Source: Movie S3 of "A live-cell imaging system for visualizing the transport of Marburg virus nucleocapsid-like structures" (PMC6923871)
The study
The authors set up a non-infectious system, usable outside BSL-4 laboratories, to film Marburg virus nucleocapsid-like structures (NCLSs) in living Huh-7 human hepatoma cells. The cells are transfected with plasmids for the viral proteins NP, L, VP35, VP24, VP40 and GP, a viral minigenome, T7 polymerase and VP30-GFP.

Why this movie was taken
It belongs to a set testing drugs that act on the cytoskeleton; companion movies show DMSO (control) and cytochalasin D, which depolymerises actin. Here the cells received nocodazole, which depolymerises microtubules, at 15 h after transfection, for 3 h before filming (about 18 h after transfection). The caption gives 0.15 µM, but the methods give 15 µM, so the dose is uncertain. Single greyscale panel; the signal is VP30-GFP, which labels NCLSs, but VP30 outside NCLSs also gives signal. Images every 2 s for 90 s (45 frames); no clock is printed. Scale bar 10 µm.

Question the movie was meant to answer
With nocodazole present, do the GFP-labelled signals move, and if so how far, how fast and in what manner?

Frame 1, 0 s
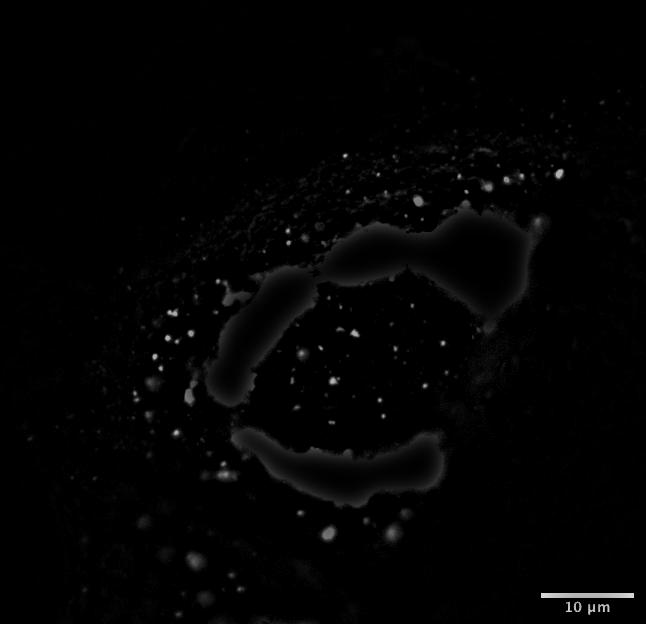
This Huh-7 cell is making the parts of Marburg virus without the infectious virus. NP coats the minigenome RNA, and VP35 and VP24 help build it into a helical nucleocapsid-like structure (NCLS). L and VP30 belong to the transcription machinery, and VP30-GFP, which binds NP, serves as the tag. In filovirus-infected cells, nucleocapsids form in cytoplasmic inclusion bodies, leave them, and travel to the plasma membrane, where VP40 and GP support budding. Earlier work attributes that travel mainly to actin polymerisation. Nocodazole asks whether microtubules are needed too: if they are, long directed runs should be lost; if not, runs should continue.

About 18 h after transfection, assembly is well advanced. Large inclusions, several micrometres thick, curve around a central area that is probably the nucleus; their dark interiors are probably a display or processing effect, not hollows. Many small VP30-GFP bodies lie outside them, and fine, short, streak-like signals crowd the peripheral cytoplasm on one side. The smallest and elongated ones are candidate NCLSs. Rounder, larger ones may be small inclusions or other VP30 aggregates, and those over the nuclear area could lie above, below or within it. Microtubules are unlabelled, so their loss is assumed, and one frame cannot show movement.

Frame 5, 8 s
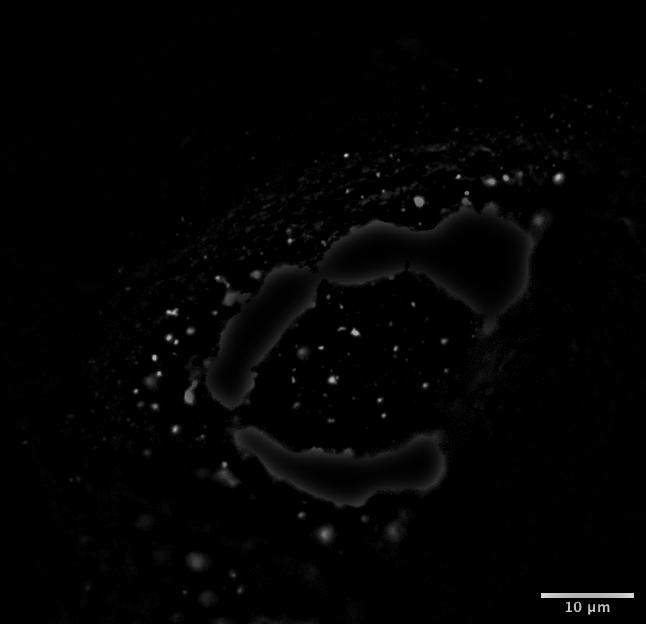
Under nocodazole, at least two small VP30-GFP bodies already travel in a sustained way in the sparse far periphery, while the inclusions act as near-static reservoirs. Beyond the end of the streak belt, past the right-hand inclusion, an elongated body runs inward by about 1.5 µm in 8 s (0.18 µm/s), and a fainter one runs the opposite way, outward, by about 1.2 µm (0.15 µm/s). Most bodies over the probable nucleus barely shift, and opposite courses side by side rule out drift, whole-cell movement or one shared flow. Their speeds lie in the range reported for Marburg nucleocapsids, so both are good NCLS candidates. The streaks outside the upper inclusions also change arrangement, but are too crowded to match one by one.

Larger bodies beside the inclusions mostly jostle by about half a micrometre or less. In the cluster near the left tip of the lower inclusion, a small body shifts around a brighter neighbour by roughly 0.5 µm, then blurs into it; that could be contact, or just overlap in depth. Actin-driven transport could move the two runners without microtubules, though the driver is unlabelled, and no NCLS is clearly seen leaving an inclusion.

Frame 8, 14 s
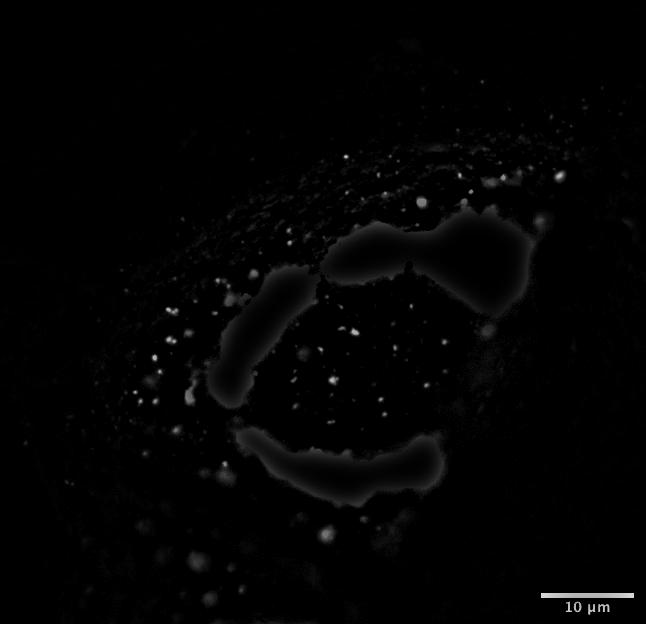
Large and small VP30-GFP bodies now behave differently under nocodazole. In the far periphery beyond the streak belt, the two runners draw level and begin to pass in opposite directions, about 0.8 µm apart: the outward one covers about 0.9 µm in 6 s (0.14 µm/s), while the inward one slows to about 0.5 µm. Independent, opposed courses fit cargo driven separately, probably by actin, rather than cytoplasmic flow.

Beside the left inclusion, two bright bodies close from about 0.9 to 0.5 µm apart, step by step over 6 s, and another near the cell's left side shifts by about 0.5 µm. That is below 0.1 µm/s on average. Marburg nucleocapsids in infected cells have been reported at roughly 0.1-0.5 µm/s, so these larger bodies are probably jostling in crowded cytoplasm rather than being transported. Several others below the lower inclusion dim in place, more likely leaving focus than disassembling.

A rounded body at the lower tip of the right-hand inclusion now stands clearer of it. It could be a small inclusion separating, or one already beside it coming into focus; it is too large to be a single NCLS.

Inclusions and nuclear-area bodies stay put to within a few hundredths of a micrometre. The streaks still cannot be followed individually.

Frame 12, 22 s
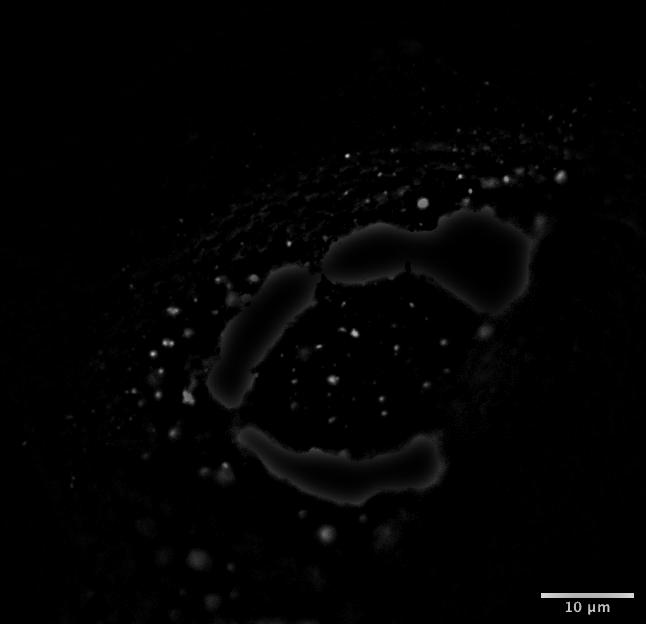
The far-peripheral runners have passed each other and keep their opposite courses under nocodazole, which is persistence that caged motion would not give. The inward, elongated one speeds up again, covering about 1.2 µm in 8 s (0.15 µm/s), and the outward one covers about 0.8 µm.

The larger bodies still act as confined cargo. One close pair beside the left inclusion shifts together by about 0.5 µm over 8 s, with its spacing little changed. The two bodies may be tethered, or carried by the same patch of cytoplasm. A second pair just above it blurs into one irregular spot, by contact or by overlap in depth. The elongated body near that inclusion's lower tip becomes more compact and lumpy by 18 s, so it is probably a cluster of several assemblies rather than a single NCLS.

Of two spots between the peripheral streaks and the left inclusion, one vanishes between 16 and 18 s while its neighbour stays, which fits movement out of focus. Tiny spots flicker in the gap between the left and upper inclusions, but none traces a path outward. The crowded streak belt keeps rearranging, without a run that can be followed inside it.

The rounded body under the right-hand inclusion has not moved away, so a separation in progress now looks less likely.

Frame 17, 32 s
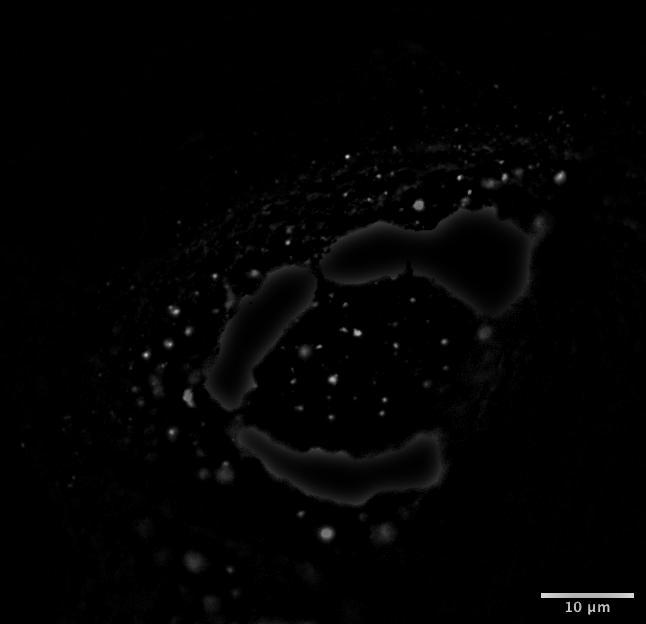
Directed movement in the far periphery continues under nocodazole. The inward runner advances about 1.5 µm over 10 s, and the outward one about 1.4 µm; since 0 s the latter has covered about 4.2 µm on a nearly straight line at 0.13 µm/s. A third body, closer to the cell apex, glides more slowly along the faint cell margin, about 0.8 µm in this interval. Actin could carry all three, and slow movement of the margin itself could contribute to the third.

The larger bodies still move like confined cargo. One beside the left inclusion steps about 0.7 µm outward over 10 s, with a pause and a slight reversal, and the rounded body outside the upper inclusions shifts about 0.4 µm, sideways and inward. Both average below 0.1 µm/s, so crowding or local flow explains them better than sustained transport.

The close pair near that outward-moving body is a single spot from 28 s on. The two bodies may have touched, or rotated so that one lies over the other; fusion cannot be shown.

Over the probable nucleus, one faint body brightens steadily in place, probably rising into focus rather than recruiting VP30. Two neighbouring spots lower in that area shift in opposite directions by a few tenths of a micrometre, so these bodies jiggle independently.

The inclusions keep their outlines and release nothing visible. Inside the streak belt no run can be followed.

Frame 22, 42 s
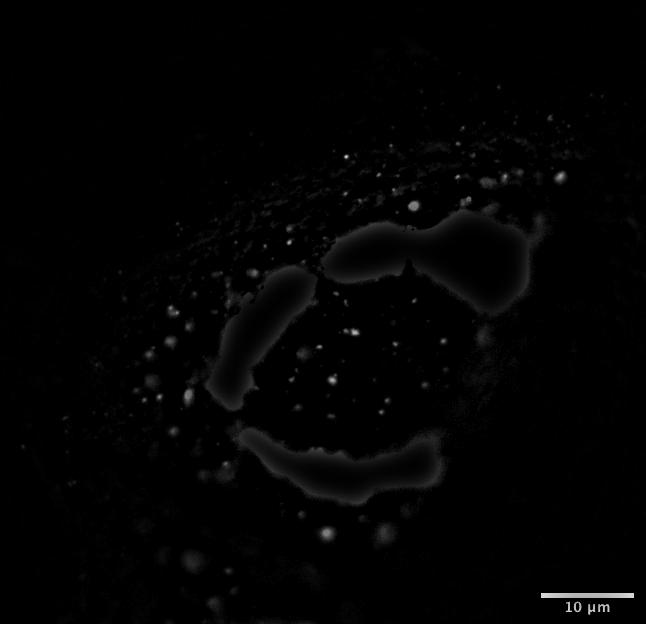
A run that has lasted since the first frame now ends against another VP30-GFP body: the inward far-peripheral runner covers a further 1.3 µm or so, reaches a nearly stationary body at about 40 s and overlaps it by 42 s. Since 0 s it has travelled about 5.5 µm almost straight, at 0.14 µm/s on average, within reported nucleocapsid speeds. If nocodazole worked, long directed transport does not need intact microtubules. Whether the two bodies touch or only cross in depth cannot be told.

Elsewhere displacements remain short. Outside the left inclusion, one body holds its position, then shifts about 0.5 µm back toward the inclusion after 38 s while dimming. Its brief speed just over 0.1 µm/s shows that speed alone cannot identify transport; persistence separates this step from the run. The rounded body outside the upper inclusions creeps about 0.5 µm, mostly early, then slows.

Over the probable nucleus, two neighbouring bodies close from about 1.5 to about 0.9 µm apart, evidence of independent movement, though not of attraction.

The rounded body below the right inclusion fades almost in place, as do several others, probably through a focus change rather than disassembly. The inclusions release nothing visible. The peripheral streaks keep rearranging, and their run lengths remain unresolved.

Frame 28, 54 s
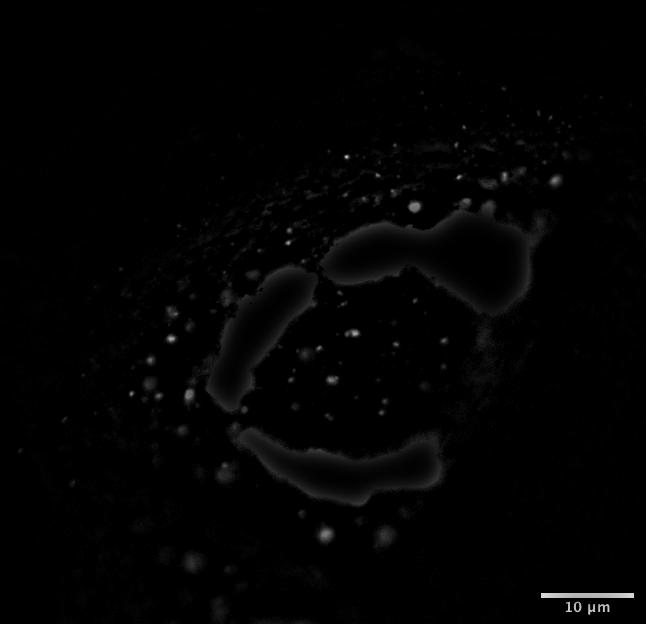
VP30-GFP bodies continue to make directed runs in the far periphery. The elongated runner appears to come out on the other side of the body it overlapped, separating by 48 s, and moves on inward by about 0.8 µm by 54 s; it changes orientation as it goes, as a rod following a curved track might. The overlap leaves open whether the same body goes on. Outside the left inclusion, a small body leaves the edge of the streaky cytoplasm and runs outward about 1 µm in the last 6 s (0.17 µm/s), while an elongated body further out stays put.

Larger bodies move more slowly. Below the left inclusion, a rounded one creeps about 0.9 µm inward, toward the gap between the left and lower inclusions, just under 0.1 µm/s. A smaller body nearby shifts about 0.5 µm outward while the elongated body between them stays put, so one broad flow cannot explain both. Caged random motion or local cytoskeletal pushing could. The rounded body outside the upper inclusions hardly moves.

The left inclusion's lower tip bulges at 50-52 s, and a discrete round spot stands at that place at 54 s. This is the best candidate so far for material pinching off, although a body rising into focus beside the tip would look alike.

The cleft between the upper inclusions looks shallower, but focus or display effects could cause that as easily as coalescence.

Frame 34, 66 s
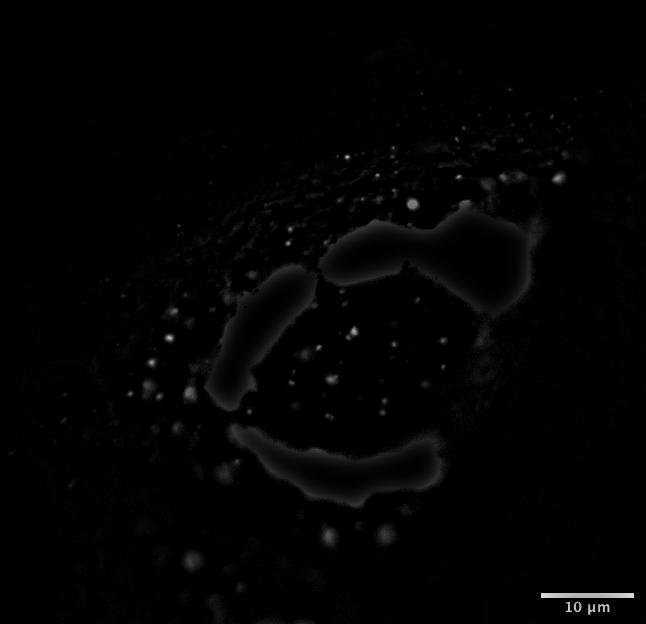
Outside the left inclusion, a small VP30-GFP body makes a clear directed run under nocodazole: it moves outward about 2.9 µm over 12 s without reversing, at 0.24 µm/s. An elongated body a few micrometres ahead shifts by less than 0.2 µm, so drift, cell-edge movement or broad flow cannot be the cause. Earlier work found Marburg nucleocapsids at about 0.2 µm/s from inclusions to the plasma membrane and 0.1 µm/s along it, driven by actin (PMC4199773). This body therefore moves like an NCLS, and if nocodazole worked, microtubules are not needed for it. At the opposite end of the belt, the elongated inward runner continues about 1.2 µm at 0.1 µm/s.

The spot first seen at the left inclusion's lower tip touches it for several frames, then shifts about 0.5 µm away, mostly after 64 s; release remains possible but unproven. Conversely, a faint body next to the lower inclusion's left tip becomes continuous with it by about 60 s, through contact, fusion or overlap in depth.

Over the probable nucleus, a close pair turns from side by side to diagonal, as a loosely tethered or crowded pair might. The peripheral streaks remain unresolved.

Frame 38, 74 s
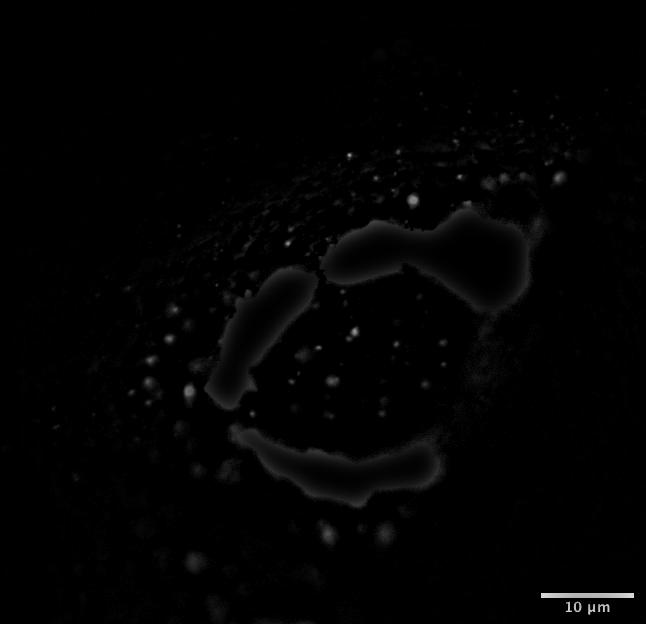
Directed movement spreads to more small VP30-GFP bodies in the far periphery. The outward runner beyond the left inclusion goes on by about 1.9 µm (0.24 µm/s), and the elongated body ahead of it, still until 68 s, now sets off outward too, about 1.1 µm in 6 s. Sudden starts after a long wait fit cargo being engaged by a motile machinery, probably actin assembly, better than diffusion. At the far end of the belt, another small body runs inward about 2.2 µm (0.27 µm/s), and one near the cell apex moves outward by about 1 µm.

The larger bodies stay caged. The rounded one outside the upper inclusions creeps roughly 0.5 µm outward while its neighbours barely shift. Random, non-directional movement is also how small inclusion bodies are distinguished from nucleocapsids in this kind of system (PMC12607913).

The spot near the left inclusion's lower tip shifts another 0.3 µm or so, then stalls by about 70 s, so its short departure has not become a directed exit. On that inclusion's outer flank, faint bodies become clearer from 68 s, and by 74 s one appears continuous with the edge as a small knob. That could be contact, fusion or overlap in depth, and a bud in the opposite direction is less likely because signal was already visible outside.

Most bodies over the probable nucleus hold their places, and the streak belt remains mobile but unresolved.

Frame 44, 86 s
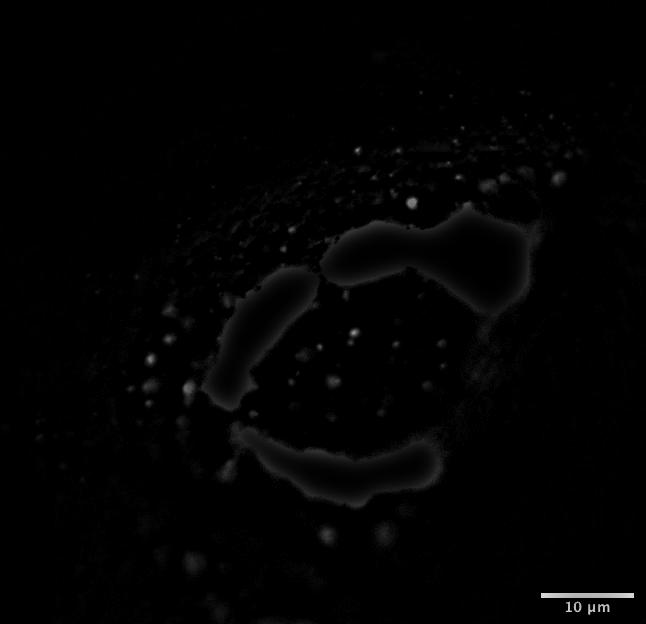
Small VP30-GFP bodies show two kinds of movement under nocodazole: sustained runs in the far periphery and brief stop-and-go steps nearer the inclusions. Beyond the left inclusion, the small runner and the elongated body both continue outward, about 2 µm each in 12 s, on roughly parallel courses. At the other end, the inward runner covers about 3.1 µm (0.26 µm/s), and the body near the cell apex moves outward by more than 2 µm. Separate runs in opposite directions fit actin-driven transport and exclude drift or one shared flow.

A bright spot in the streak belt creeps until 80 s, then shifts about 1.1 µm along and outward by 84 s, roughly 0.28 µm/s, and slips back about 0.4 µm by 86 s. A neighbouring spot barely moves. Its speed matches a run, but the reversal fits a local push or caged motion better. Another spot, outside the gap between the left and upper inclusions, waits until about 82 s, then shifts about 0.7 µm inward.

Larger bodies stay caged: the rounded one outside the upper inclusions edges back inward by about 0.3 µm. The left inclusion's knob fades into a smoother edge, through absorption or focus change. A diffuse body below the lower inclusion's left tip becomes teardrop-shaped, with a faint extension toward it, perhaps a tether or an overlapping small body. Release remains unproven.

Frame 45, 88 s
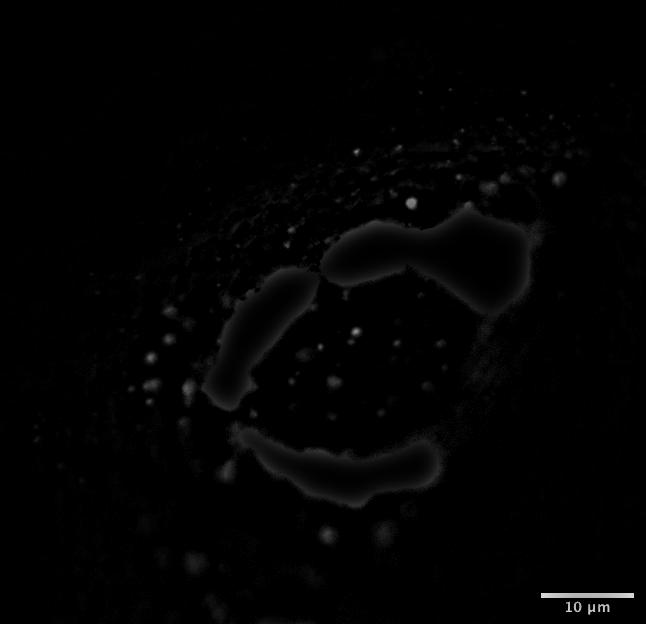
Small VP30-GFP bodies are still moving at transport-like speeds under nocodazole. Beyond the left inclusion, the runner and the elongated body each advance another 0.5 µm or so outward in these 2 s, and the inward runner at the other end reaches the body gliding along the cell margin. The runner beyond the left inclusion has now covered about 8.5 µm in 40 s on a nearly straight course, 0.21 µm/s on average.

Nearer the inclusions, the spot outside the gap between the left and upper inclusions shifts about 0.6 µm away from the left inclusion (roughly 0.3 µm/s), undoing most of its earlier inward step while its close neighbour stays put. Such a switch fits alternating pushes or caged random motion. The bright belt spot that stepped at 80-84 s does not resume its outward path.

Larger bodies barely move. One outside the left inclusion lengthens slightly, perhaps two overlapping assemblies, and the inclusions release nothing visible.

Over the whole movie, most signals are caged, but a few small ones make directed runs of about 4 to 8 µm. If nocodazole worked, long NCLS transport survives without intact microtubules, and actin is the likely driver, though neither filament system is labelled here. How many of the crowded streaks also make long runs remains open.

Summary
Viral proteins in this Huh-7 cell assemble NP-coated minigenome RNA into NCLSs, probably within the large inclusions, and VP30-GFP marks both. In infected cells, nucleocapsids leave inclusions and travel to the plasma membrane, mainly by actin. Here nocodazole should have removed the microtubules, though they are unlabelled.

From 0 to 88 s the inclusions persist as near-static reservoirs, with small edge changes and no proven release. Larger bodies jostle and reverse as if caged: the rounded one outside the upper inclusions shifts sideways and inward by 36 s, rests, moves outward by 74 s, then slips back. Small bodies in the sparse far periphery behave differently. Past the right-hand inclusion, one runs inward about 5.5 µm over 0-40 s while another passes it outward, about 4.2 µm over 0-32 s. Beyond the left inclusion, one runs outward about 8.5 µm over 48-88 s, and an elongated body that had waited follows a near-parallel course after 68 s, for about 3.5 µm. Another runs inward about 5.4 µm over 64-86 s. The crowded streak belt rearranges throughout. Many bodies dim in place, through focus loss, bleaching or both.

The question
Yes: signals move with nocodazole present, in two manners. Most are caged or stop-and-go, travelling 1 µm or less with reversals. A few small ones make long, nearly straight runs of about 4 to 8 µm, averaging 0.13-0.24 µm/s, within reported nucleocapsid speeds. Bodies passing in opposite directions and stationary neighbours exclude drift or shared flow. Both outward and inward runs occur.

In the companion movies, bodies in the DMSO control also make long runs, while those in the cytochalasin D cell are almost motionless and make no run above 3 µm. This points to actin rather than microtubules, with one cell per condition. A later study of this virus with 15 µM nocodazole found the same: long paths persisted and were lost with cytochalasin D (PMC12607913). Drug effectiveness here remains unproven without a microtubule stain, and the runs inside the crowded streaks cannot be counted at 2 s intervals.

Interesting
1. Two runners pass each other about 0.8 µm apart, and the inward one seems to continue past a stationary body it meets at about 40 s. Neighbouring cargoes may each be pushed by their own actin tail rather than share a one-way track. The opposite courses are certain, the tails are a guess. Filming VP30-GFP with a live actin label would test this.

2. Mobility differs by region. Several bodies over the probable nucleus keep nearly the same places from 0 to 88 s, while the peripheral streaks rearrange. They may be trapped against or inside the nucleus, or be immobile aggregates. The contrast is fairly certain, its cause is not. Nuclear-envelope labelling, z-stacks and single-particle tracking would test this.

3. The left inclusion's lower tip bulges at 50-52 s, a discrete spot stands there at 54 s, and it shifts away by about 66-70 s, then stalls. It may be material pinching off before any transport starts, or a body coming into focus. My confidence is low. Fast z-stacks and photoconvertible VP30 would distinguish them.

4. Material outside the left inclusion, irregular at 0 s, is largely gone by 88 s, and a knob there smooths after 74 s. Small bodies may join inclusions, as liquid-like condensates can, but focus change could explain this. My confidence is low. Fast z-stacks and photobleaching recovery would help.

